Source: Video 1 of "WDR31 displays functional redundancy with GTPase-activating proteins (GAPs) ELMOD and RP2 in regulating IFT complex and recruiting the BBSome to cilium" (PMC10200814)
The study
The authors ask what WDR-31 (a WD-repeat protein), ELMD-1 (the worm ELMOD orthologue) and RPI-2 (the worm RP2 orthologue) do in cilia of C. elegans sensory neurons. ELMOD and RP2 are GTPase-activating proteins. They compare mutants with wild type, using fluorescently tagged intraflagellar transport (IFT) proteins and motors.

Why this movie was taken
It follows IFT-74::GFP (human IFT74), a component of IFT complex B, tagged at its own gene (single copy), in living worms immobilised with levamisole. After a title card, three greyscale panels are shown side by side: wild type (left), wdr-31;elmd-1 double mutant (middle) and wdr-31(tm10423);rpi-2;elmd-1 triple mutant (right). Bright signal is IFT-74::GFP. Brackets mark the cilia base, at the top; the meaning of the arrowheads and asterisks is not stated. The cilia are probably the tail (phasmid, PHA/PHB) cilia used for the paper's IFT analysis. Methods give 3 frames per second, up to 120 frames, on an epifluorescence microscope; playback speed is not stated and no clock is printed. Scale bar 3 µm.

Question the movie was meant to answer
How is IFT-74::GFP distributed along the cilia, and how does it move, in each genotype?

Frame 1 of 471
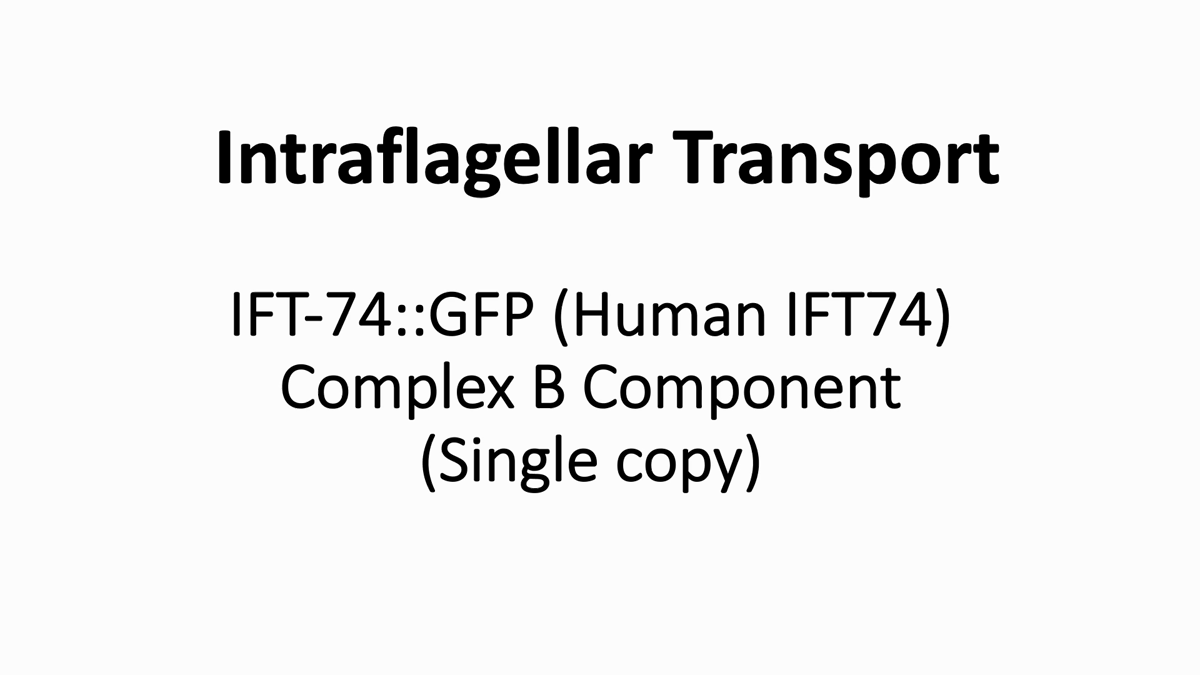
The system is the sensory cilium of C. elegans neurons, probably the phasmid cilia in the tail, which the neuron builds and maintains by intraflagellar transport. Cilia make no protein of their own, so IFT trains gather at the base and carry tubulin and other cargo outward along the axoneme. In wild-type worms, other work shows that kinesin-II and OSM-3 share the outward haul along the doublet-microtubule middle segment, OSM-3 alone continues along the distal singlets, and dynein-2 returns the trains from the tip. IFT-74 is a core subunit of complex B, where with IFT-81 it helps bind tubulin, so IFT-74::GFP reports where trains load, travel, turn around or stall. Because it is tagged at its own gene, its level should be close to natural.

The experiment asks whether this traffic needs WDR-31, ELMD-1 and RPI-2. The last two belong to families that switch off small ARF/ARL GTPases; RP2 acts on ARL3, which controls cargo release in cilia. Losing them could plausibly disturb train entry, turnaround or return, leaving complex B stranded.

This frame is only the title card, naming the marker; no cilium is visible, so the state of transport in any genotype is still unknown.

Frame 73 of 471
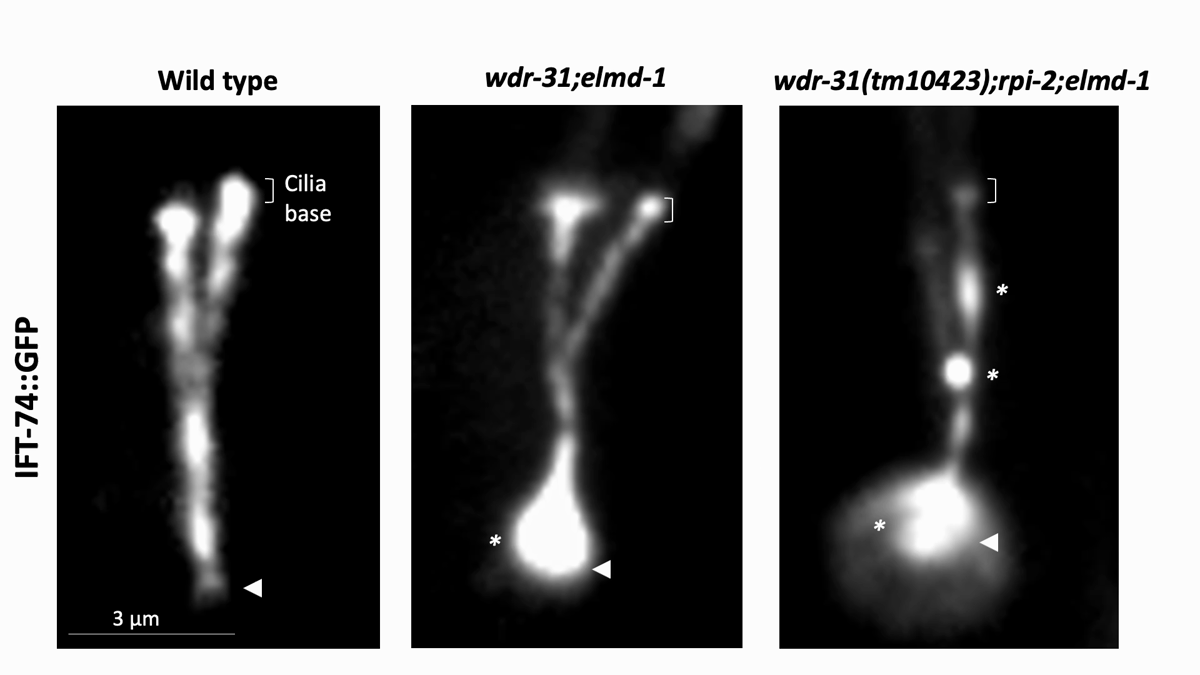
Complex B spreads along the whole wild-type cilium but piles up at the far end in both mutants. In wild type, IFT-74::GFP is rich at the two ciliary bases, patchy along the shafts and weak at the arrowhead, probably the tip, as expected if trains arriving there are soon turned around and sent back.

In the double mutant the bases still hold complex B, yet the shafts are thin and end in a bulb about 1.4 µm wide. In the triple mutant the base is dim, two dense clumps and a fainter streak sit along the shaft, and a bright distal mass lies within a rounded halo about 3 µm across, which could be a swollen ending, released material or out-of-focus light.

Complex B must have entered these cilia and travelled outward at some time before filming; one frame cannot show whether it still does. Faulty turnaround or dynein-2-driven return is the likelier cause, because C. elegans lacking the dynein-2 heavy chain CHE-3 lose return transport and fill with IFT proteins (PMC3112216), though excess entry could also contribute. Stranded complex B might deplete the triple mutant's base, if display scaling is comparable.

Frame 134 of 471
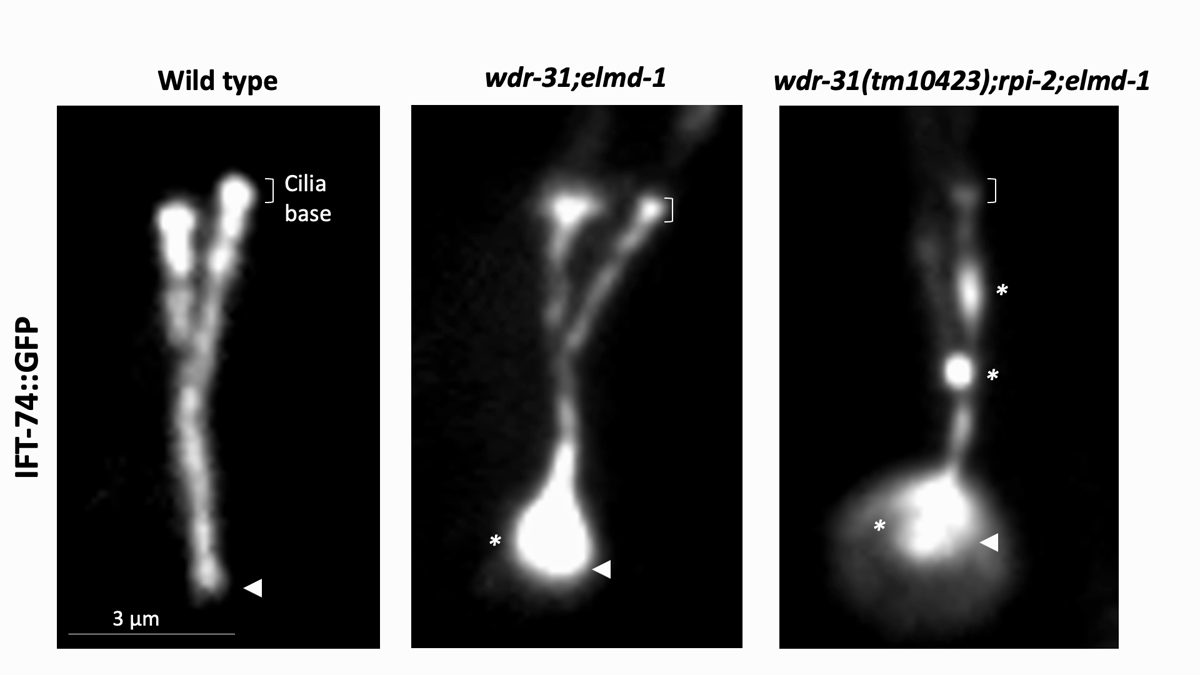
Trains of complex B run tipward along wild-type cilia, while the large mutant deposits stay put. In the cilium whose base lies farther from the bracket, an IFT-74 patch partway along the shaft moves about 1 µm toward the tip before reaching the convergence, and in its neighbour another moves nearly as far. Kinesin-2 motors probably carry both. Patches on the shared distal shaft merge and separate until the signal is more even. IFT-74 reaches the tip without building a lasting pool there, so delivery and removal are probably near balance, although no return journey is clear yet.

In the double mutant, faint patches also slide tipward along the thin shafts, so the bases still send trains out, while the distal bulb keeps its place and shape. The jump in brightness at the end affects the whole panel, including nearby background, so it is not new complex B arriving.

In the triple mutant both shaft clumps and the distal mass hold position, so they are probably stalled or trapped complex B. A much fainter pulse nevertheless leaves the base and creeps toward the first clump, so entry has not stopped. Steady brightness does not prove immobility: subunits could still exchange, especially where the signal is saturated.

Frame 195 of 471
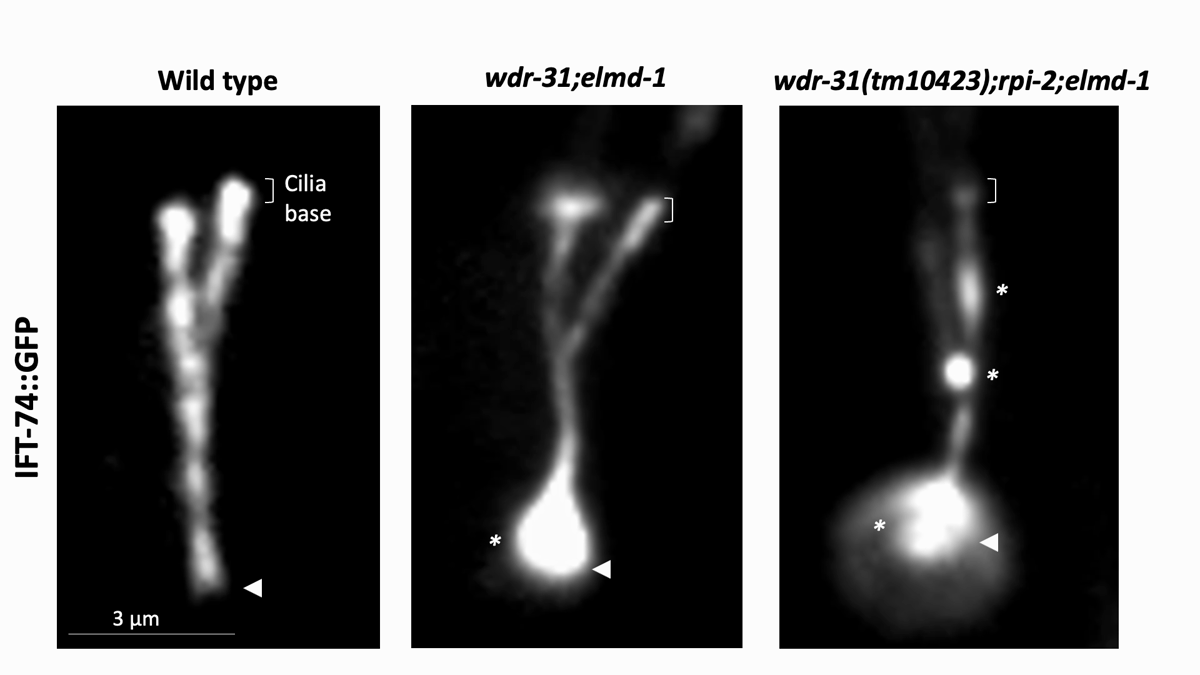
Wild-type cilia keep dispatching complex B from the base. In the cilium whose base lies farther from the bracket, an IFT-74 patch buds from the base and moves slowly tipward behind an earlier patch that is already travelling faster along the shaft. This fits trains starting slowly as they cross the ciliary gate and then speeding up; single kinesin-II motors in phasmid cilia show the same rise in speed beyond the transition zone (PMC11043347). On the distal shaft, patches separate around a dim gap, the gap refills and a beaded row remains, with no pool growing at the tip. The two cilia converge there, so patches from both probably overlap.

The double mutant also loads trains. In one cilium, signal confined to the base draws out into the adjoining shaft, and in the other a faint patch slides tipward through the convergence. The distal bulb does not visibly change and could hold complex B from both cilia.

In the triple mutant the clumps and distal mass stay fixed, but a faint pulse moves about 0.6 µm from the base toward the first clump, the clearest so far. Outward supply therefore continues in both mutants while their deposits remain uncleared.

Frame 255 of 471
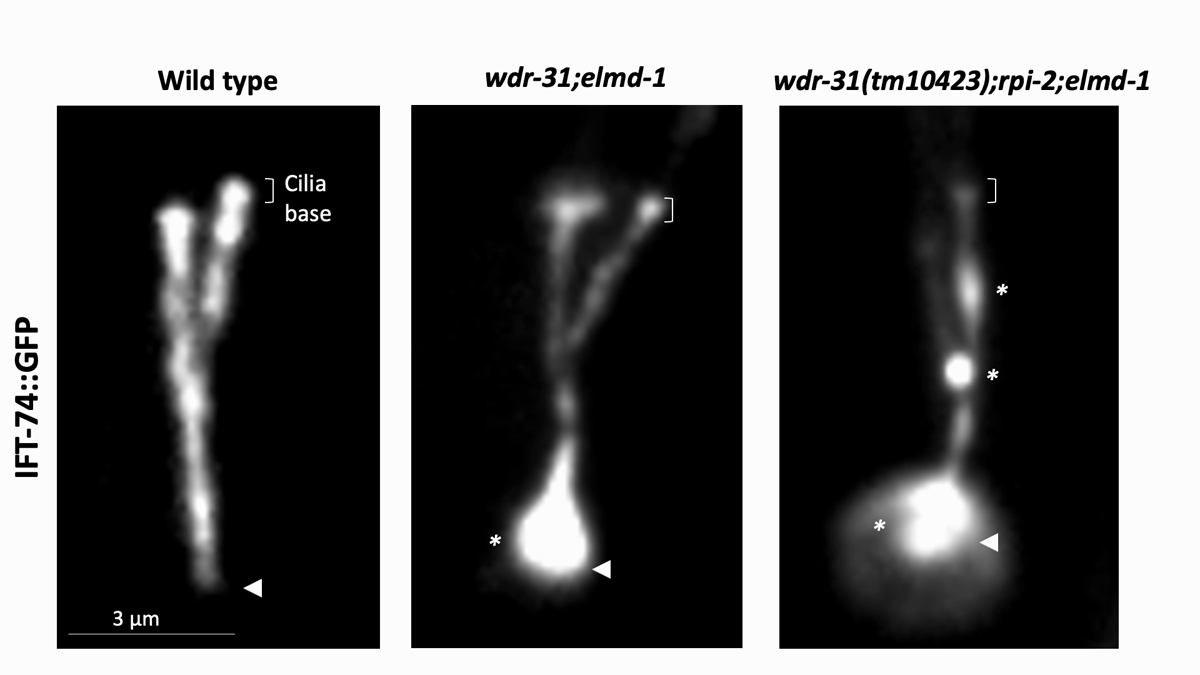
Wild-type cilia show complex B being cleared from the far end. A compact IFT-74 patch stands out just short of the tip, then the brightest distal signal shifts roughly 1 µm back toward the base, leaving the tip dim. This fits turnaround followed by dynein-2-driven return, though overlap of the two cilia keeps it tentative. Other patches meanwhile move tipward along both shafts, so traffic runs both ways.

In the double mutant, the signal that had stretched from one base detaches and travels tipward as beads, leaving a compact basal spot behind. In the other cilium a faint patch moves several tenths of a micrometre back toward the base, the first sign that some complex B still returns. It may have turned around before reaching the bulb. A separate patch forms in the shared shaft just before the bulb's neck and stays near there, as if trains slow or queue at the entrance to the deposit. The bulb itself shows no visible clearance.

The triple mutant's deposits remain fixed. Faint pulses creep outward from the bases of both the clump-bearing cilium and its dim neighbour, but movement between the second clump and the distal mass is too weak to read with confidence.

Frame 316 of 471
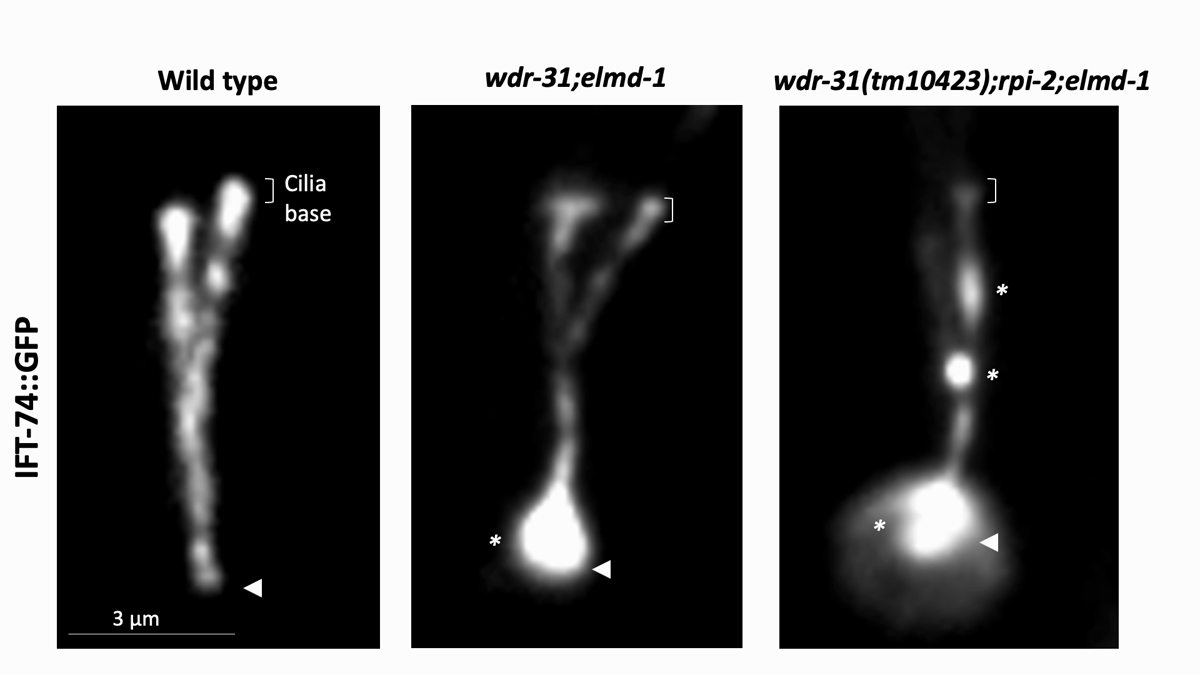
Wild-type cilia send trains out of both bases. In one cilium, complex B draws out from the base, pinches off as a separate IFT-74 patch and moves about 0.6 µm tipward, behind another patch travelling the same way. Its steady outward course identifies it as a departing train or cluster of trains, not a returning one. In the other cilium a new extension begins to leave its base near the end. Distally, a small patch appears near the tip, becomes set apart by a dim gap, and weak signal finally reaches almost to the arrowhead. Complex B therefore gets to the tip, but in small amounts, consistent with prompt turnaround.

In the double mutant, a patch in one cilium slides more than 1 µm tipward to the convergence, so outward transport along the shaft works. The isolated patch before the bulb weakens into a smoother streak and then re-forms at nearly the same spot, so this is probably a recurring site of slowing or queueing. The bulb persists.

The triple mutant's deposits again do not move, yet another faint pulse leaves the base and advances toward the first clump. Complex B is probably still being fed to that deposit, though its arrival cannot be seen against the bright clump.

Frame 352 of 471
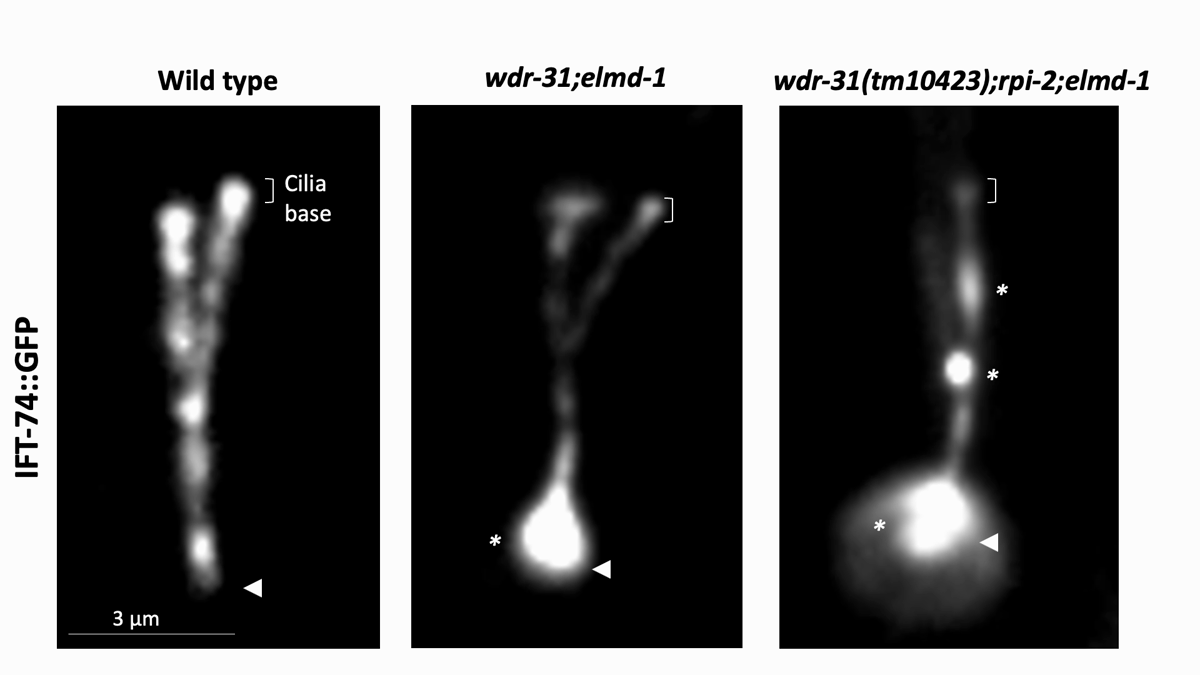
Wild-type cilia now show a train that can be followed outward from its own base. In the cilium whose base lies farther from the bracket, the complex B that had begun to leave the base gathers into a compact IFT-74 patch and advances roughly half a micrometre or more before the two cilia converge, so overlap is less of a problem here. It is probably a kinesin-driven train or cluster of trains. The same base becomes two-lobed, as the next train probably loads. In the other cilium, the patch that had separated from the base edges tipward and fades into the shaft. Distally, another patch nears the tip and a gap opens behind it, yet the extreme tip dims, so complex B still does not accumulate there.

In the double mutant a faint patch moves tipward in one cilium and the bead before the bulb's neck brightens again. Bases, shafts, bulb and nearby neuronal background then dim abruptly together, which points to focus or illumination, not to complex B being cleared.

The triple mutant's deposits stay fixed while another faint pulse advances from its base.

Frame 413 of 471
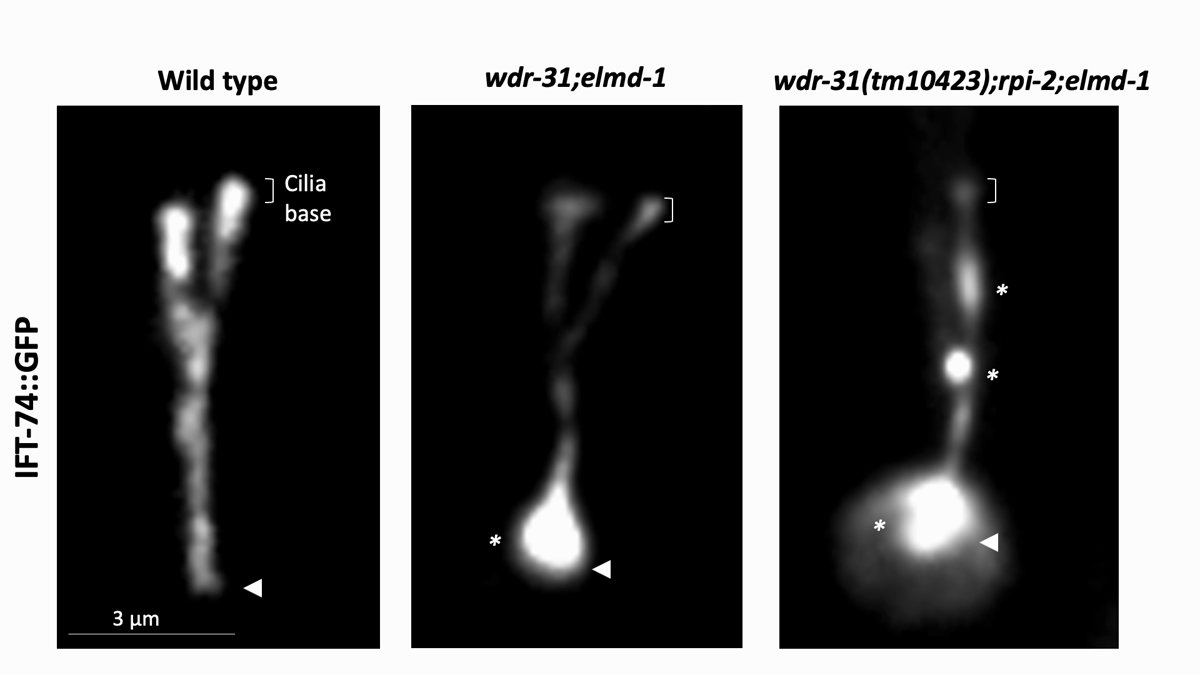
Wild-type cilia show what is probably a turnaround near the tip. A compact IFT-74 patch lies just short of the tip, fades to a streak, brightens again at nearly the same place, then drifts about half a micrometre back toward the base as its signal spreads. This fits a train arriving, pausing to reorganise and leaving under dynein-2, although overlap of the two cilia means that different trains could contribute. The patch followed from its base keeps moving tipward into the convergence, while other signal near the convergence moves baseward in the second cilium, so trains pass in both directions. One base stays drawn out into its shaft while the other cilium's shaft dims, so the two cilia apparently release trains independently.

In the double mutant, faint patches continue tipward in both cilia, one of them through the convergence toward the bulb, yet the bulb keeps its size. Supply without visible clearance continues.

The triple mutant's clumps and distal mass remain in place apart from a shared shift of less than 0.1 µm, which is probably slight movement of the worm. A faint pulse again moves about 1 µm from the base toward the first clump.

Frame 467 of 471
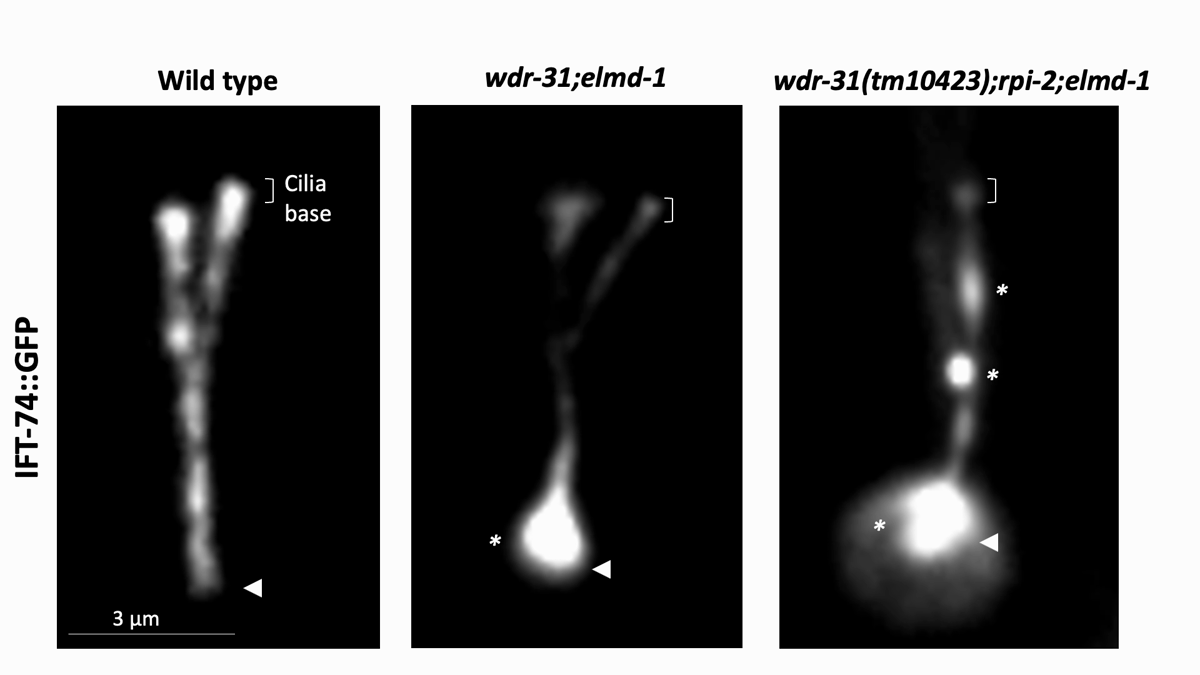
Wild-type cilia release complex B from the base again. In the cilium whose base lies farther from the bracket, the drawn-out IFT-74 signal shrinks back to a basal spot as a diffuse patch farther along the shaft tightens and shifts roughly half a micrometre tipward, before the two cilia converge. Like the earlier patches that moved steadily outward, this is probably a kinesin-driven train. The other shaft refills beyond its own base, and the distal segment breaks into beads while the tip stays dim, so delivery and removal still appear balanced.

In the double mutant, a faint patch leaves one base and moves outward behind a dim stretch of shaft, and the bead travelling beyond the convergence fades as it nears the bulb's neck. The bulb neither grows nor shrinks visibly. The triple mutant's clumps and distal mass remain in place, apart from slight drift, while one more faint pulse creeps from its base.

Overall, both mutants still send complex B outward but retain long-lived deposits that wild type lacks. This favours faulty turnaround or return over failed entry. One faint baseward patch in the double mutant suggests that return is impaired, not absent, but the movie cannot identify which step fails or which protein's loss is responsible.

